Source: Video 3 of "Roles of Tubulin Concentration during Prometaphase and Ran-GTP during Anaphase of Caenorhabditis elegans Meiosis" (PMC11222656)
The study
The authors image oocytes and meiotic embryos inside living, anaesthetised C. elegans to study how the meiotic spindle forms without centrosomes. They test the Ran pathway and follow the distribution of soluble tubulin and other proteins.

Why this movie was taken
It follows tubulin that cannot form microtubules, without a microtubule drug, around germinal vesicle breakdown (GVBD, breakdown of the oocyte nucleus). The cell is a −1 oocyte, the most mature prophase-arrested oocyte. GFP::TBA-2(T349E) (green) is an alpha-tubulin mutant that can pair with beta-tubulin but cannot polymerize. mCherry::histone (magenta) marks chromosomes and a non-chromosomal pool in the nucleus, which the authors use to judge the state of the nuclear envelope. Three panels show the same field: left, both channels ("Combine"); middle, mCh::histone; right, GFP::unpoly Tub. Spinning disk confocal; the methods give 30 s between images for GVBD movies. There is no printed clock or scale bar in the frames seen.

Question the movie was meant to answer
How is unpolymerizable tubulin distributed between the nuclear region and the cytoplasm, and does this change over time around GVBD?

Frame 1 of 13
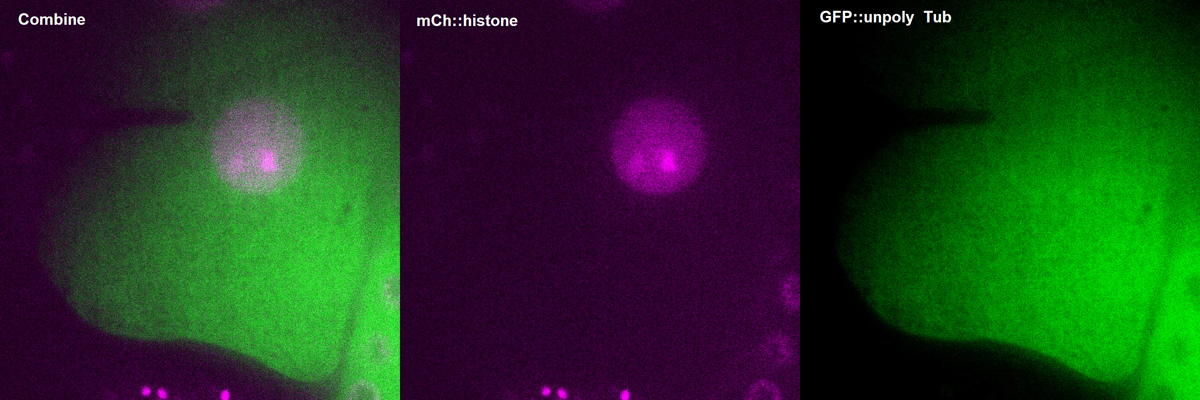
The −1 oocyte is a large cell held in meiotic prophase, with its chromosomes paired as bivalents inside the germinal vesicle. When maturation is triggered, normally by a sperm-derived signal, the envelope loses its barrier function and breaks down, and a spindle assembles around the chromosomes without centrosomes. That requires tubulin to reach the chromosomes. GFP::TBA-2(T349E) cannot join microtubules, so any local enrichment would have to come from the behaviour of soluble tubulin rather than from polymer. The movie asks whether such enrichment happens, and when relative to envelope opening.

The nucleus is still a distinct compartment: mCherry::histone fills a sharply bounded, round nucleoplasm, with condensed chromosomes as one bright clump and a fainter one beside it. The other bivalents are probably out of this plane. The retained histone pool argues that the envelope has not been grossly lost, though it cannot exclude a small leak.

Mutant tubulin fills the cytoplasm diffusely, without fibres. The nucleus shows neither a clear void nor a bright disk in this channel, so nuclear and cytoplasmic tubulin look roughly similar here. This could mean that some tubulin already enters, or that out-of-focus cytoplasm masks partial exclusion. The broad brightness gradient across the oocyte probably reflects imaging depth, so the nucleus is best compared with adjacent cytoplasm.

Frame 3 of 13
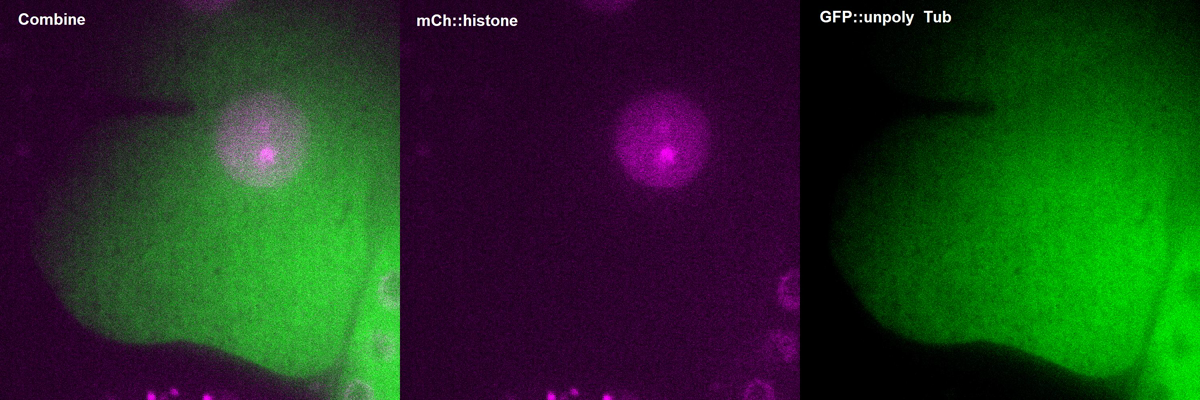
The germinal vesicle still works as a separate compartment, and soluble tubulin has not visibly redistributed over about a minute (at 30 s per image). The nucleoplasm keeps its round pool of mCherry::histone, with no obvious spread into the surrounding cytoplasm. It looks slightly dimmer and its edge a little softer now, which could be the first hint of leakage, but a small focus shift would look the same.

The chromosomes visible in the plane change: a third cluster came briefly into view, and now one bright cluster and one faint one remain. This supports the earlier idea that other bivalents lie above or below the plane. The nucleus probably shifts or turns slightly in the living gonad, so this is not evidence of chromosomes congressing.

GFP::TBA-2(T349E) stays diffuse, with neither a nuclear disk nor a clear void. While the nucleus still retains its histone, any nuclear tubulin enrichment is therefore too weak to detect here.

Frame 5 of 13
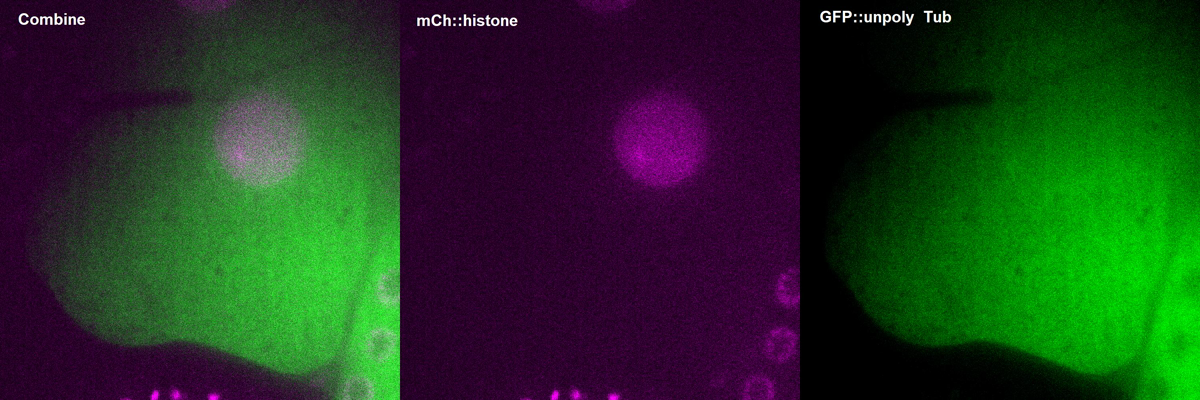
The germinal vesicle is still intact enough to hold most of its contents, so the oocyte has not visibly entered GVBD. Over this further minute or so, the nucleoplasm keeps its mCherry::histone pool at about the same diameter, with no histone cloud spreading into the cytoplasm. The pool does dim, slowly and in the same direction in each image, by a little over a tenth across the interval, while the neighbouring germ-cell nuclei get no dimmer. A slow leak, bleaching or a drift in depth could each do this, since the germ-cell nuclei also come into better focus, so the dimming I raised earlier as possible leakage stays open.

The bivalents are still scattered through the large nuclear volume. Two clusters were clear midway, but both have now left the plane and only a faint spot remains near the nuclear edge. A change this fast, with no matching loss of the histone pool, fits the nucleus or gonad shifting through the focal plane better than chromosome decondensation or loss.

GFP::TBA-2(T349E) still shows no nuclear disk or clear void against adjacent cytoplasm, so soluble tubulin has not detectably concentrated around the chromosomes while the envelope retains histone.

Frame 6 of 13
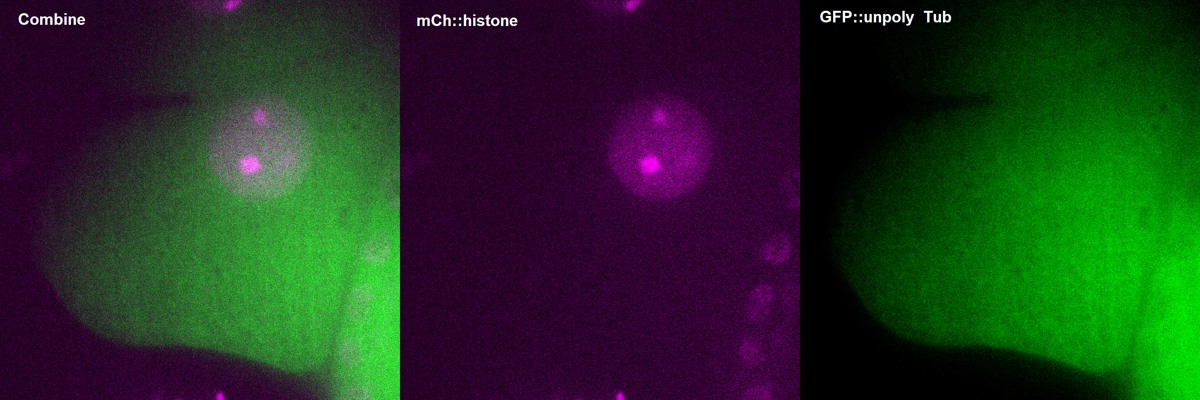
The germinal vesicle is still closed to most of its histone pool, and the oocyte remains before visible GVBD. The mCherry::histone nucleoplasm keeps a round, distinct boundary with no cloud in the adjacent cytoplasm. Its profile is slightly wider, by about 7%, and two compact chromosome clusters are back in view. Because the smaller neighbouring nuclei, probably germ cells of the distal gonad, change profile at the same time, the worm or gonad has most likely moved, so that the focal plane now cuts the nucleus nearer its widest level. The returning clusters confirm that the chromosomes were out of plane, not lost or decondensed.

The nucleoplasmic histone is only a few percent dimmer, whereas the neighbouring nuclei dim more and the oocyte's own cytoplasmic GFP drops by about a tenth. A change in imaging depth is enough to explain this step; continued loss at a steady focus would argue for leakage.

GFP::TBA-2(T349E) remains diffuse across nucleus and nearby cytoplasm, even with chromosomes in plane, so soluble tubulin shows no detectable nuclear enrichment yet.

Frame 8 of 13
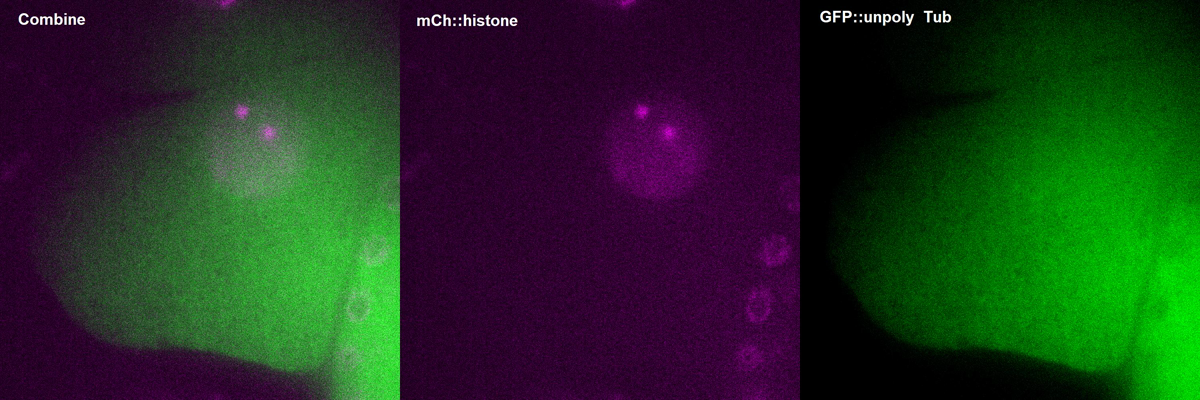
The germinal vesicle is starting to lose its barrier, and soluble tubulin is beginning to enter as it does. The nucleoplasmic mCherry::histone pool fades by about a tenth in the first interval and by a further third in the second, all around the nucleus, with its diameter almost unchanged. The neighbouring germ-cell nuclei do not fade with it; their chromatin rings become clearer. That weakens my earlier reading that imaging depth explained the dimming, and argues against bleaching. The likely process is soluble histone leaking through an increasingly permeable envelope and diluting into the large cytoplasm, which would explain why no cloud is visible outside. A round remnant of the pool persists, so breakdown is not complete.

Chromosomes remain compact and separate: three clusters appear midway, then two, consistent with bivalents crossing the focal plane rather than assembling on a spindle.

GFP::TBA-2(T349E) forms no disk that the eye can pick out, but the nuclear region brightens by roughly 5% relative to adjacent cytoplasm between the last two images, after staying slightly below it. Out-of-focus cytoplasm dilutes this signal, so the real change is probably larger. Tubulin therefore appears to move in during the same 30 s in which histone loss speeds up, rather than long after it.

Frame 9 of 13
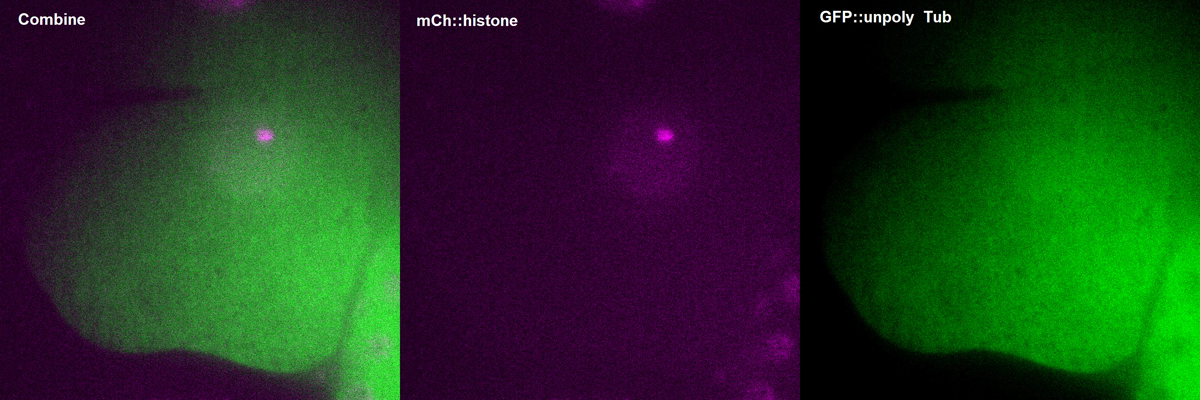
The germinal vesicle is losing its barrier to histone while soluble tubulin begins to exceed its cytoplasmic level there: within one 30 s interval the free mCherry::histone pool drops by about 40% to a faint, soft-edged haze, while the chromosome cluster still in plane stays bright. Chromatin-bound histone is retained as the free pool fades, which is what dilution into the much larger cytoplasm through an increasingly leaky envelope would produce. The gonad also moved, since the neighbouring germ-cell nuclei changed from rings to blurred disks and the oocyte outline shifted, so part of the fading may be focal. Continuing the earlier decline, though, it makes leakage more likely. A residual pool, about a quarter of the starting level, still marks the nuclear region, so mixing is incomplete.

The second cluster has probably left the plane; one bright spot is not evidence of chromosomes gathering.

GFP::TBA-2(T349E) is now about 5–10% brighter over the nuclear region than in the surrounding cytoplasm once the cell's brightness gradient is allowed for. The excess is faint and broad, about as wide as the nucleus, and the same region showed none before histone loss sped up. Tubulin thus starts to concentrate before the last free histone has gone, so the envelope or its remnant is still limiting mixing when enrichment begins.

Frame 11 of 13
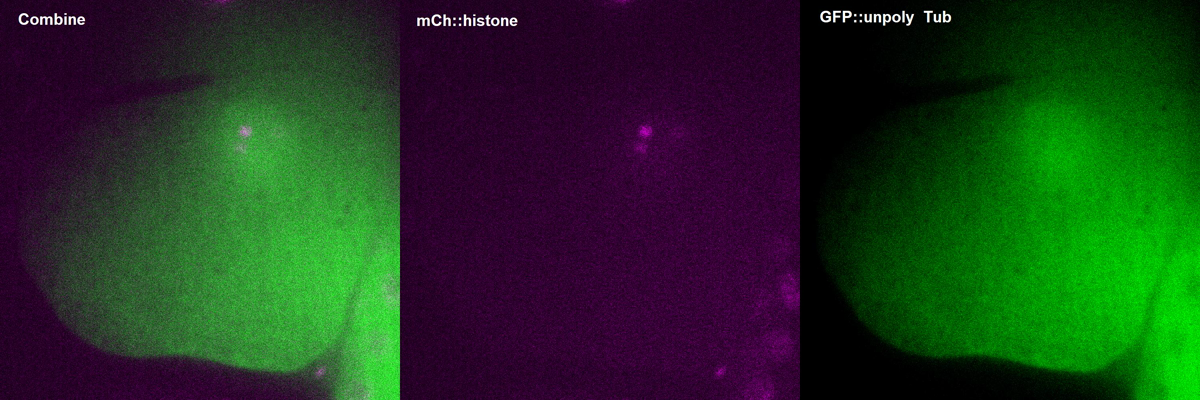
Soluble tubulin is now concentrating strongly in the nuclear region as the germinal vesicle loses its free histone. Over these two intervals, the remaining mCherry::histone haze thins almost to background while compact chromosome clusters persist, supporting progressive GVBD. The GFP::TBA-2(T349E) excess over adjacent cytoplasm grows from about 10–15% to about 20–30%, turning a faint patch into a clear, soft-edged disk with the chromosomes inside it. This continues the rise that began as histone loss sped up.

Because this tubulin cannot polymerize, the disk is unlikely to be spindle microtubules. Entry through a leaky envelope would only equalize concentrations, so an excess needs something more: perhaps binding to nuclear-region proteins, continued import through a partly working envelope, or exclusion of yolk and organelles, leaving more fluid volume for tubulin. Exclusion is plausible here, since ER, mitochondria and yolk granules are reported to stay out of the worm oocyte's nuclear and spindle volume through metaphase I (PMC12495482). The Ran pathway might contribute, but this movie does not test it. Motion or focus alone poorly explains histone falling while tubulin rises in the same place.

The two visible clusters and a faint third remain separate, without clear spindle alignment.

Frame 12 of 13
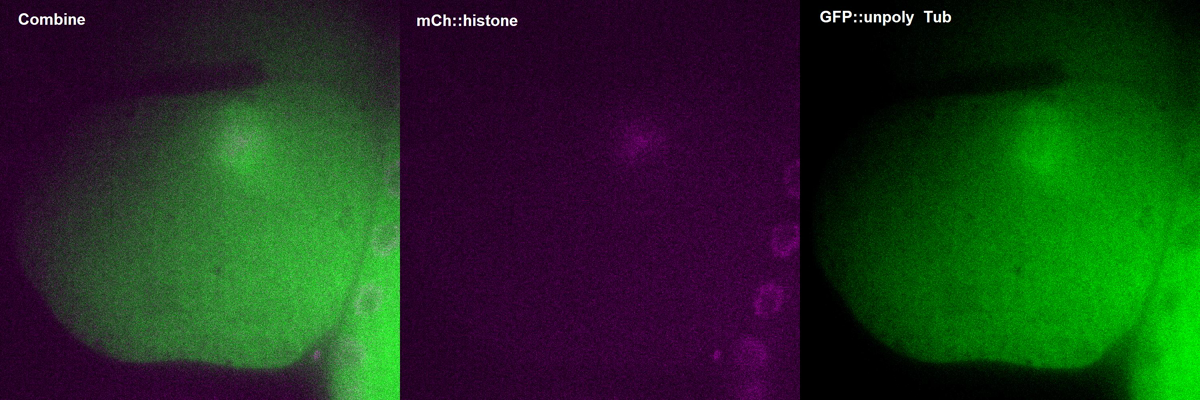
The oocyte keeps concentrating soluble tubulin where its nucleus was, and the enrichment is now stronger and more compact. GFP::TBA-2(T349E) forms a slightly elongated patch, about a tenth narrower than before and roughly 30–40% brighter than adjacent cytoplasm, with no fibres. A freely diffusing pool should spread within seconds, so an excess lasting across 30 s intervals needs a standing cause, probably binding, exclusion of organelles from the region, or remnant membranes around it. In fly and worm embryos, unpolymerized tubulin also gathers in the nascent spindle region once the envelope opens (PMC4114980).

The patch may be shrinking as the nuclear remnant collapses, but the gonad moved again, as some neighbouring nuclei's return to sharp rings shows, so a different section could also make it look smaller. The oocyte itself is changing too: the cleft separating it from the adjacent germline tissue, probably the next oocyte, widens, and a gap opens beside the gonad arm, as if the cell were starting to round up.

The compact chromosome clusters have given way to one blurred mCherry::histone patch within the tubulin patch. This is probably chromosomes just out of focus rather than a restored nucleoplasmic pool, and it does not show whether they are gathering.

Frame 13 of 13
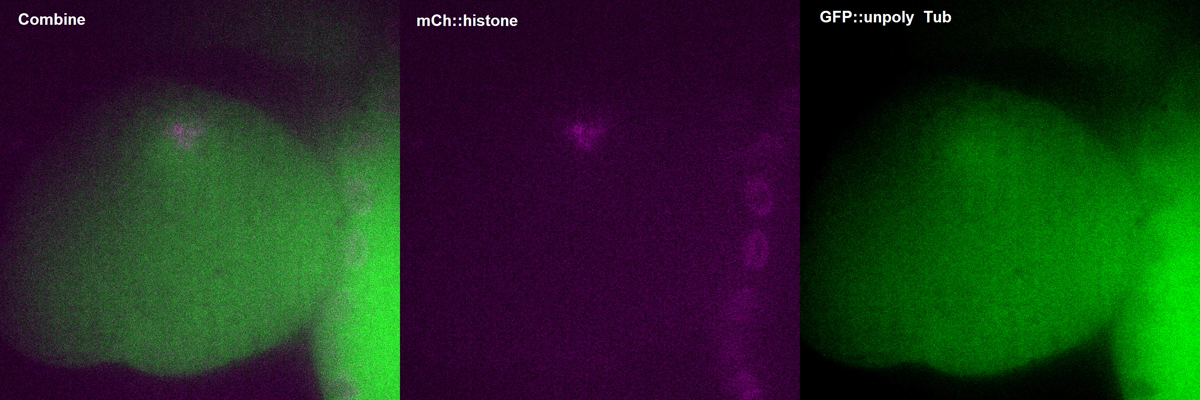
The oocyte still holds an excess of soluble tubulin around its chromosomes, but the excess is weaker and more diffuse: GFP::TBA-2(T349E) is roughly 15% above adjacent cytoplasm, perhaps half the previous contrast or less, still without fibres. One reading is that the enrichment is fading as remnant membranes open further or as binding sites are lost, which would let tubulin mix back into the cytoplasm. However, the whole oocyte shifted and changed outline, carrying the chromosomes sideways by about half a nuclear diameter, and its cytoplasm is slightly dimmer while the neighbouring gonad is not. A different section or depth could therefore explain much of the drop. One time point cannot separate these.

The cell has pulled away from its neighbours, with a wide gap on both sides, and its outline is now smoothly ovoid, which fits the rounding that accompanies maturation in worm oocytes.

Free mCherry::histone has not returned to the nuclear region, which supports my view that the previous blurred patch was chromosomes out of focus. Several chromosome spots now lie close together, tighter than the earlier scattered clusters but no nearer the oocyte surface. This may be early gathering for spindle assembly, but a single plane cannot confirm it.

Across the movie, tubulin enrichment began as histone loss sped up and grew while the last free histone disappeared, without requiring the labelled tubulin to polymerize.

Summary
This −1 oocyte passes from an intact germinal vesicle into GVBD, and soluble tubulin collects where the nucleus was. Times assume consecutive images 30 s apart. From 0 to about 2.5 min (frames 1–6), the nuclear envelope holds a round pool of free mCherry::histone around compact bivalents, dimming only slowly, while GFP::TBA-2(T349E) is diffuse, with no nuclear disk or clear void. Histone loss speeds up between 3 and 4 min (frames 7–9), when the free pool falls by about 60%, and by 5 min (frame 11) it is almost gone. Chromosome-bound histone remains, so the free pool has probably leaked out and been diluted in the cytoplasm. Nuclear tubulin first rises at 3.5 min, by about 5%. Its excess over adjacent cytoplasm is about 5–10% at 4 min, 10–15% at 4.5 min, 20–30% at 5 min and 30–40% at 5.5 min, then about 15% at 6 min, when the oocyte has shifted. Because this tubulin cannot polymerize, the excess is unlikely to be spindle microtubules. Something must favour it there, such as binding, organelle exclusion or remnant membranes. At 6 min the chromosomes lie close together, but no spindle can be identified.

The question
The movie answers this for one cell. Before rapid histone loss (frames 1–7), unpolymerizable tubulin in the nuclear region is similar to, or a few percent below, adjacent cytoplasm, although out-of-focus cytoplasm could hide stronger exclusion. The distribution then changes: tubulin rises in frame 8, exceeds the cytoplasm in frame 9 while some free histone remains, and forms a clear disk by frame 11 and a more compact patch in frame 12. Enrichment therefore starts as the envelope becomes leaky and needs no polymerization of the labelled tubulin. The percentages are probably underestimates, since out-of-focus light dilutes them. Whether the enrichment ends is not settled: the weaker signal in frame 13 coincides with movement, and in a companion recording the same tubulin is still concentrated around metaphase I chromosomes and disperses at anaphase I, which makes early dispersal less likely. One cell and one plane cannot show generality or mechanism.

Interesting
1. The oocyte changes from a lobed to a rounded, ovoid outline by frame 13, and gaps open between it and the neighbouring germline from frame 12. Worm oocytes round up during maturation, and a companion oocyte also rounds and separates from its neighbour soon after losing its free histone, so this is probably cortical rearrangement before ovulation. Confidence is moderate, because the gonad moved. Volume imaging with a membrane marker, timed against histone loss, would test it.

2. Small germ-cell nuclei beside the oocyte appear darker than their cytoplasm in the tubulin channel (frames 1 and 8), whereas the oocyte nucleus shows no clear void. The mature oocyte nucleus may exclude tubulin less strictly. Confidence is low, given differences in depth and cytoplasmic brightness. Depth-matched z-stacks and photobleaching of the nuclear pool would test it.

3. Tubulin collects as histone disperses, so the nuclear region treats the two proteins differently. Organelle exclusion is one candidate: in a companion recording, GFP::GCN4-pLI, which is not tubulin, also rises from slightly below to about 15% above the cytoplasm as free histone is lost, inside a persisting ring of ER. Selective binding is another: in mitotic worm embryos, plain GFP and free histone enter the nuclear region but do not accumulate (PMC9273622). I am confident of the contrast but not of its cause. Comparing inert proteins of different sizes in the same oocytes, with an organelle marker, would test exclusion; photobleaching would test binding.

